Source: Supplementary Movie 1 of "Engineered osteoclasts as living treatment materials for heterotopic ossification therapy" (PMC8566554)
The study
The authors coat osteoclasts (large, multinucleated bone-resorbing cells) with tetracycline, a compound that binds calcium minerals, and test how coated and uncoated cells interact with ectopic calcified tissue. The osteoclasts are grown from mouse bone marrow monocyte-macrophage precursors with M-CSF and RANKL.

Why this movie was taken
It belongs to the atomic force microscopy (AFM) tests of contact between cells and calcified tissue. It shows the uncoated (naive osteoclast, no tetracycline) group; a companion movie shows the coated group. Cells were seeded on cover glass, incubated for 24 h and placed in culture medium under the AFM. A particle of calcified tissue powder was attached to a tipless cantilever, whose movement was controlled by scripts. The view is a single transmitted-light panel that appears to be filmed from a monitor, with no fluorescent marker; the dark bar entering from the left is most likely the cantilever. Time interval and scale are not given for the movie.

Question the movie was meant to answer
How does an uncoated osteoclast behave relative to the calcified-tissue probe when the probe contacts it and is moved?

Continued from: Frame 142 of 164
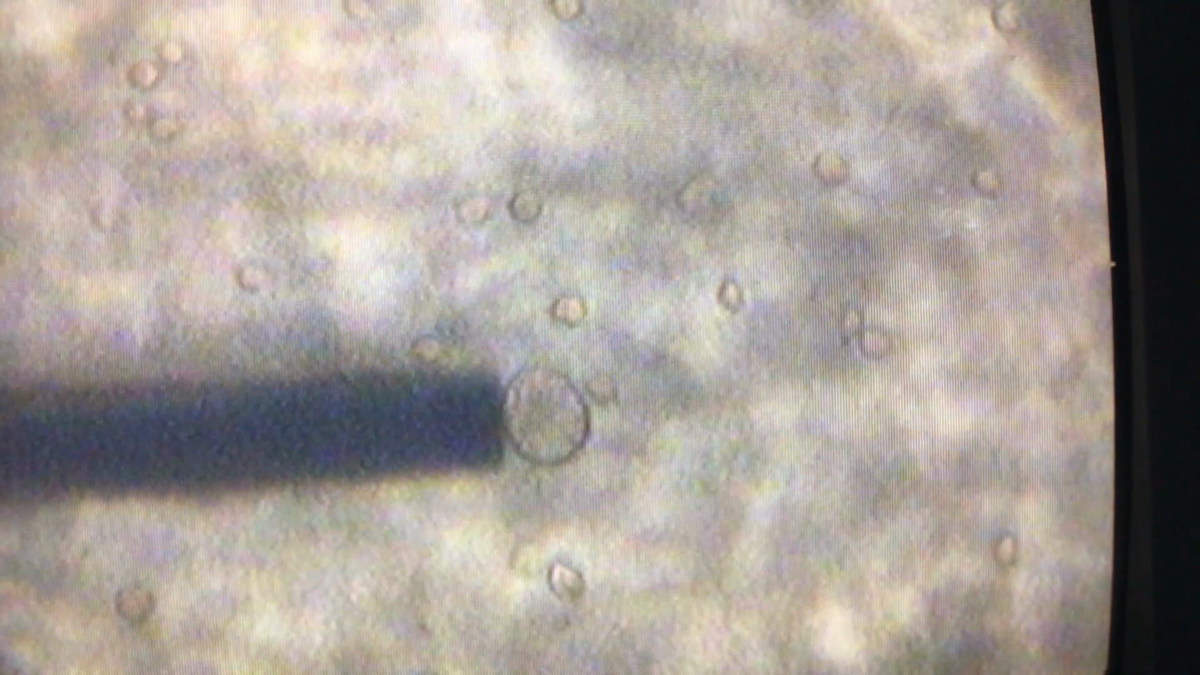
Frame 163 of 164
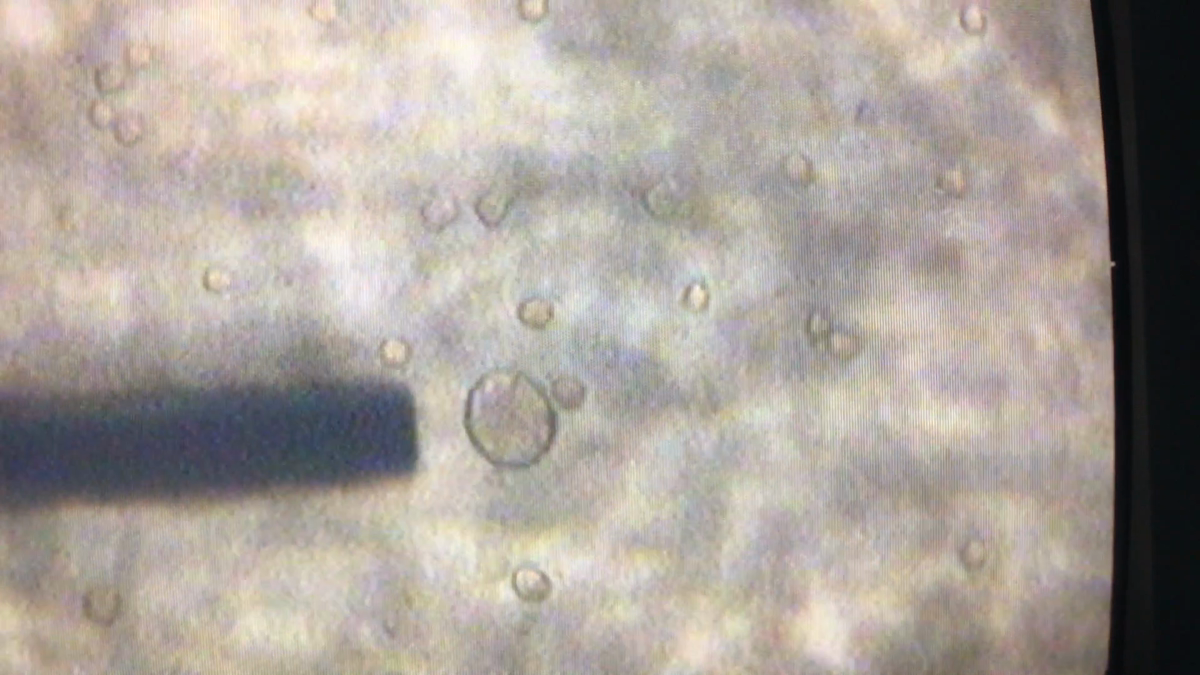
The osteoclast stays on the glass as the probe leaves it completely, so the movie comes close to its end with no visible bond between its bare membrane and the mineral. A narrow gap opens early, holds for several frames, then widens again as the cantilever retracts along its own axis, reaching about three-fifths of the cell's width. The osteoclast follows only the field's drift, matching its small neighbour and the other nearby cells.

Its whole rim is closed and still slightly longer across the pull, with no tail, resolved tether or recoil. The faintly angular rim and clearer internal texture appear as other cells sharpen, so focus explains them better than deformation or vacuoles.

If the particle did touch, the bond gave way before the cell's hold on the glass, as expected without tetracycline's calcium chelation and, if the movie runs in real time, with little time for integrin–podosome attachment. Contact was never visible, so the clean release alone cannot show that adhesion was weak; force curves or a comparison with a coated cell are needed.

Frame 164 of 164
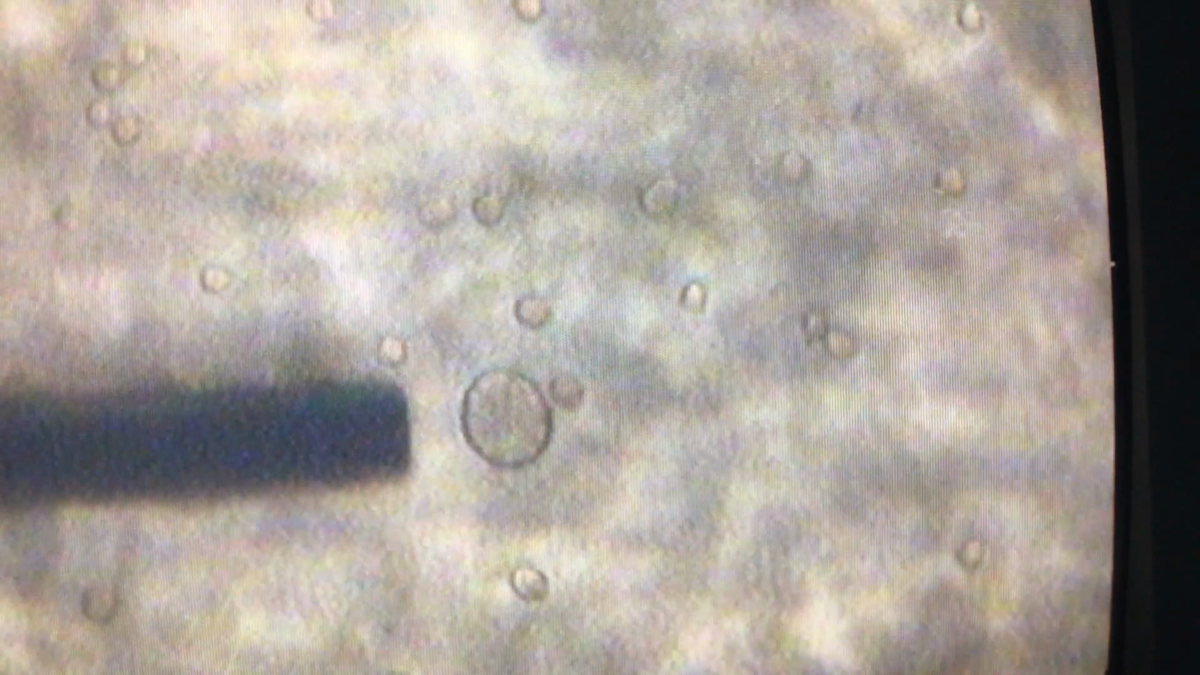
The osteoclast does not visibly respond in this last frame: it stays on the glass beside its small neighbour, and neither creeps after the probe nor springs back. The cantilever's retraction and the field's drift each contribute a small shift. The gap of about three-fifths of the cell's width widens by only a few percent, a step similar to others in this retraction, so the withdrawal is probably cut off by the end of the movie.

The rim that looked faintly angular one frame earlier is again a smooth, slightly oval curve, and the internal texture is softer. A change this quick, with no load visibly applied, fits a focus or contrast difference better than the cortex relaxing after a pull. The oval, still longer across the retraction direction, remains most simply the cell's resting shape, set by cortical tension and poor spreading.

The bare cell thus ends intact and unattached to the probe at this resolution, consistent with weak mineral binding without tetracycline, but contact itself was never seen.

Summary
Osteoclasts normally hold bone through αvβ3 integrin and actin-rich podosomes, which must be assembled. Tetracycline would add direct calcium binding, but this cell has none. The large, round cell, probably the osteoclast, is about three times as wide as the small cells, probably unfused precursors, though its nuclei are unresolved. With no time interval given, frames serve as the clock. The probe overlaps the cell from the start and moves in strides separated by rests. It reaches the cell's centre line and rests there in frames 30–42, then moves off sideways on the far side, clearing the cell by about frame 74 and holding a gap to frame 96. From frame 97 it returns, halts in frames 110–115 and rests centred again in frames 118–133. It then retracts along its own axis, ending about three-fifths of the cell's width away. Throughout, the cell stays anchored beside its small neighbour, with a smooth, slightly oval rim about a fifth longer than wide. It neither follows the probe nor visibly stretches, tethers, spreads or recoils. Apparent travel is shared field drift.

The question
The movie answers partly. The uncoated osteoclast stays on the glass, unchanged in outline, while the probe separates from it twice: sideways (frames 43–78) and along the cantilever's axis (frames 134–164). Frames 94 and 164 show the clean gaps best. Relative to the small cells, the osteoclast moves by less than about a twentieth of its width. The companion movie of a coated cell shows what holding looks like: a cell at the probe's free end, drawn out to a point toward the cantilever, is carried nearly two of its own widths past stationary objects and follows most of a later retraction. No such grip is visible here, in line with the authors' caption that uncoated cells could not adhere firmly. However, the particle, its lowering and the cantilever's deflection cannot be seen, so contact is unproven: the probe may have passed above the membrane. The coated cell is already on the probe when its movie starts, so its attachment is not shown either. A brief, weak bond or a very thin tether could be missed, and one cell per group is shown. Force curves are needed to measure the difference.

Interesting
First, the large cell has no visible lamella after 24 h on glass, where osteoclasts commonly adhere through a belt of podosomes near their margin (PMC5979552). It may lack matrix ligands, be detaching or be swollen. I am fairly sure of the round outline, but not its cause. Actin, vinculin and viability staining on plain and osteopontin-coated glass would test this.

Second, one small cell stays close beside the osteoclast with nearly constant spacing (frames 1–164). It could be a precursor approaching fusion or a chance neighbour. No fusion is seen, so my confidence in a functional link is low. Longer imaging with membrane and nuclear dyes, with and without DC-STAMP blockade, would test it.

Third, in a pair of small cells away from the probe, one partner shifts around the other, turning the pair by about 25° between frames 1 and 164, mostly before frame 90, while most other cells keep their spacing. I am fairly sure of this shift, of about half a small-cell diameter. It could mean loose attachment, medium flow or slow crawling. Timed imaging without probe movement, with actin inhibition, would separate these.

